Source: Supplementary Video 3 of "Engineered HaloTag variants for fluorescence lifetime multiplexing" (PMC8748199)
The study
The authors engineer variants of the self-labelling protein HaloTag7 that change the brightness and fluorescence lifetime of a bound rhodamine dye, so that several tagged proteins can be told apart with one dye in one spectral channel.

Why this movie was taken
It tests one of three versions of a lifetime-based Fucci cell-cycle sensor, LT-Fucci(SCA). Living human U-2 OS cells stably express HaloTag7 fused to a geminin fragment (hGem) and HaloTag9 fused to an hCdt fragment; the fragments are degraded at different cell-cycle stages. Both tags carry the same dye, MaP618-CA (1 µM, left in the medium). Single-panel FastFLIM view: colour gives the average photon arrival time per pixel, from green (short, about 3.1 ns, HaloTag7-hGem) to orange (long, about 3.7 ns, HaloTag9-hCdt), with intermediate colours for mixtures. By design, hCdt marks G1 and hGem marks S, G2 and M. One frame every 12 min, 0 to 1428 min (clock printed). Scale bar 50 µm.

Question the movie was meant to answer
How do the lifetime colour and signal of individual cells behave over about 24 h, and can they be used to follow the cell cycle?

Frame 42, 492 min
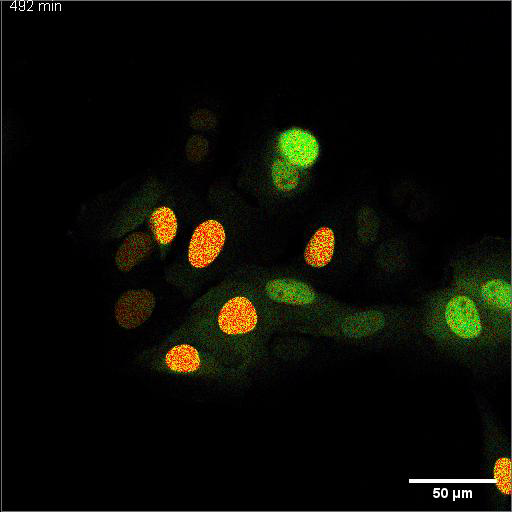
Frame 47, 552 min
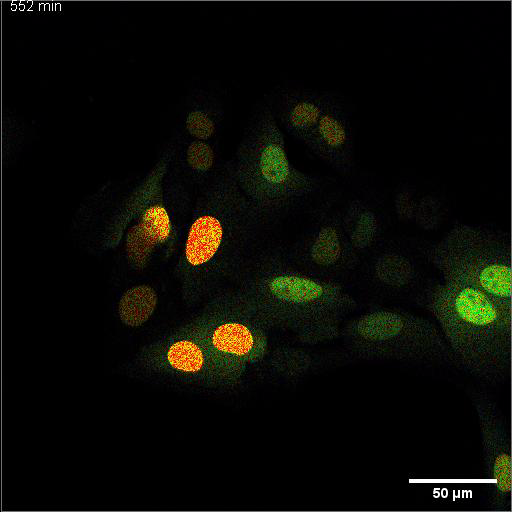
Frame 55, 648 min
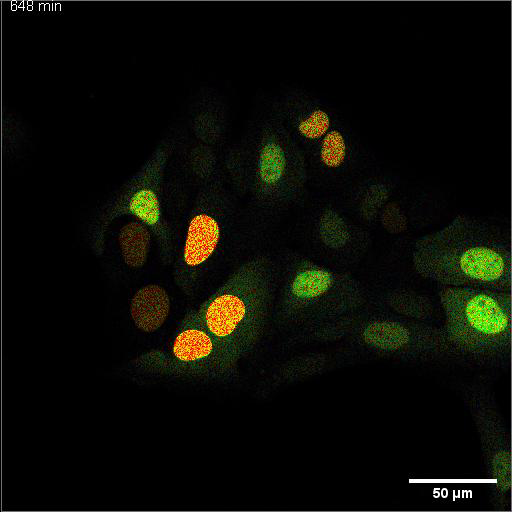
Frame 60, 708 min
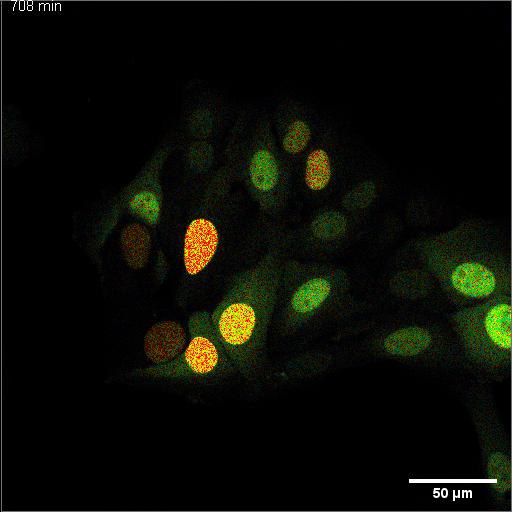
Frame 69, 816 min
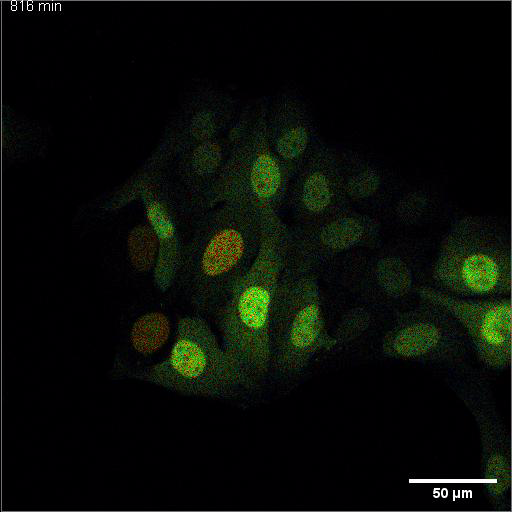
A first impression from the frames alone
Possible transient nuclear rupture: nuclear hCdt drops as long-lifetime signal appears in the same cell's cytoplasm. Seen: at 708 min this nucleus is very bright and long-lifetime, and its cytoplasm is dark. At 732 min the nucleus is dimmer and more angular, still long-lifetime, and a faint long-lifetime haze outlines the surrounding cell body. By 768 min the haze is weaker, while the nucleus is rounder but not restored. Elsewhere hCdt stays tightly nuclear, and cells clearing it show no long-lifetime cytoplasm. Known: U-2 OS and other cancer cells can have transient interphase nuclear envelope ruptures that spill nuclear proteins and then reseal. Inference: part of the first dimming here, which my notes read as flattening or early hCdt loss, may be leakage. Later S-phase clearance would then be a second, slower step. That could explain why dimming came well before the lifetime shift, and why clearance seemed unusually slow in this cell. Export of hCdt is an alternative.

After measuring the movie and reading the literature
A late-G1 nucleus may briefly leak
In one cell of one movie, a G1 marker normally held in the nucleus appeared across the cytoplasm, mostly for a single 12-minute frame, as the nucleus dimmed and shrank; this is what a brief tear in the nuclear envelope would look like, but no marker of a tear was imaged.

What could not be shown comes first. No rupture marker was imaged; the nucleus does not refill; and signal is not demonstrably conserved, with roughly 26k units found in the cytoplasm against at least 64k lost. The case rests on one cell in one movie.

What is seen is clear. The last strongly labelled G1 nucleus is steady for over two hours with an almost dark cytoplasm. At frame 61 it reaches its greatest length. One frame later it is 15% dimmer and 12% smaller, and light fills the cell out to a thin tail. Cytoplasmic red doubles, and the added light is longer-lived than other cytoplasm of equal brightness. By the next frame the added red has halved and the colour moves toward ordinary green cytoplasm, although total signal stays above its starting level.

The controls favour something beyond normal clearance, but not without exception. Of 11 other clearing nuclei, nine show only small cytoplasmic rises. Cells D and E rise by 17% and 30%, against 82% here, and E's rise is also long-lived; an orange nucleus moving alongside it may be the reason. Shrinkage alone is not special, since control A loses as much area without haze. Among 554 nucleus steps four met the joint criterion, and the three others have ordinary explanations on viewing. The two other movies gave eight hits and no repeat.

A brief interphase rupture at the start of S phase is the best explanation, at about 60%. It accounts for dimming, shrinkage and a spill lasting about one frame, in line with the drop-and-spill criterion used in HT1080 cells and with healing in about 10 min. Degradation would have to hide the refill. Ordinary clearance with new hGem, hCdt export, and a change in cell height remain open.

The first reader's observation holds. The two-step account does not: decline continues with no plateau. Nor does the slow clearance need a rupture, since control J was equally slow without haze.

The source paper shows nuclear envelope breakdown only in mitosis in the figures of this experiment, S37 and S38 included, and says nothing of interphase leakage in the passages read. Rupture in cancer cells is well known. What remains is a probable single example in a lifetime Fucci cell, and a caution that a fall in nuclear hCdt may not be degradation alone.

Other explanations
1. Ordinary S-phase clearance with hGem beginning to appear in the cytoplasm, no rupture (17%). For: nuclear decline runs on without a plateau and total cytoplasmic signal stays raised. Against: the added light is most long-lived when it first appears, and 9 of 11 clearing cells lack the step.
2. Regulated hCdt export or failed import (10%). For: no rebound. Against: abrupt, with nuclear shrinkage; but no test here separates it from rupture.
3. Change in cell height, spreading or focus (9%). For: nuclear shape changes at that moment; area loss of 11% occurs without haze in control A. Against: autofocus, steady neighbours, change of colour as well as brightness.
4. Neighbouring cell, halo or display noise (4%). For: neighbour contact does create false hits in the survey. Against: the haze follows this cell's outline and thin tail.
Mitosis is excluded: the nucleus stays bounded and the cell does not round.

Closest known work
Nearest opened: PMC8657813 (passages). HT1080 cells with mCherry-NLS; interphase ruptures are called from abrupt drops of nuclear signal with cytoplasmic accumulation, and repair from nuclear re-accumulation. Same: drop plus spill. Differs: NLS reporter, recovery seen. What is left as new is only a probable example read from a lifetime Fucci hCdt reporter in an unperturbed U-2 OS cell.
PMC12669966 (passages): NLS-GFP re-enriches about 10 min after rupture; same time scale, no Fucci.
PMC10329659 (passages): Fucci used to stage nuclear-envelope-stressed glioblastoma cells and NLS-tdTomato leakage after laser damage; not hCdt leakage as read-out in the passages read.
PMC5527285 (passages): rupture and compartment breakdown after myosin phosphatase loss; here no perturbation.
Vargas et al. 2012, transient rupturing in interphase cancer cells: seen only as a citation, not opened.
PMC6312923 and PMC8871960: search openings only; CRL4-Cdt2 destroys Cdt1 in S phase.

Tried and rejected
Viewed the survey hits: main f28 neighbour contact; main f84 frame edge; main f113 ordinary rapid clearance; Video 1 f23 and f92 whole-cell long-lived signal, f33 an adjacent long-lived cell; Video 2 f18 and f22 scale bar, f35 and f96 adjacent cells, f94 dimming without haze. Video 1 cells with long-lived cytoplasm build gradually and persist, so they are not counted as repeats; they do refute 'hCdt stays tightly nuclear elsewhere' for the other movies. The two separate steps of the first reader (leak, then later clearance) are not supported: no plateau. My earlier statement that no control showed a ring step and that this cell was the slowest was too strong: E shows a smaller step and J is as slow.

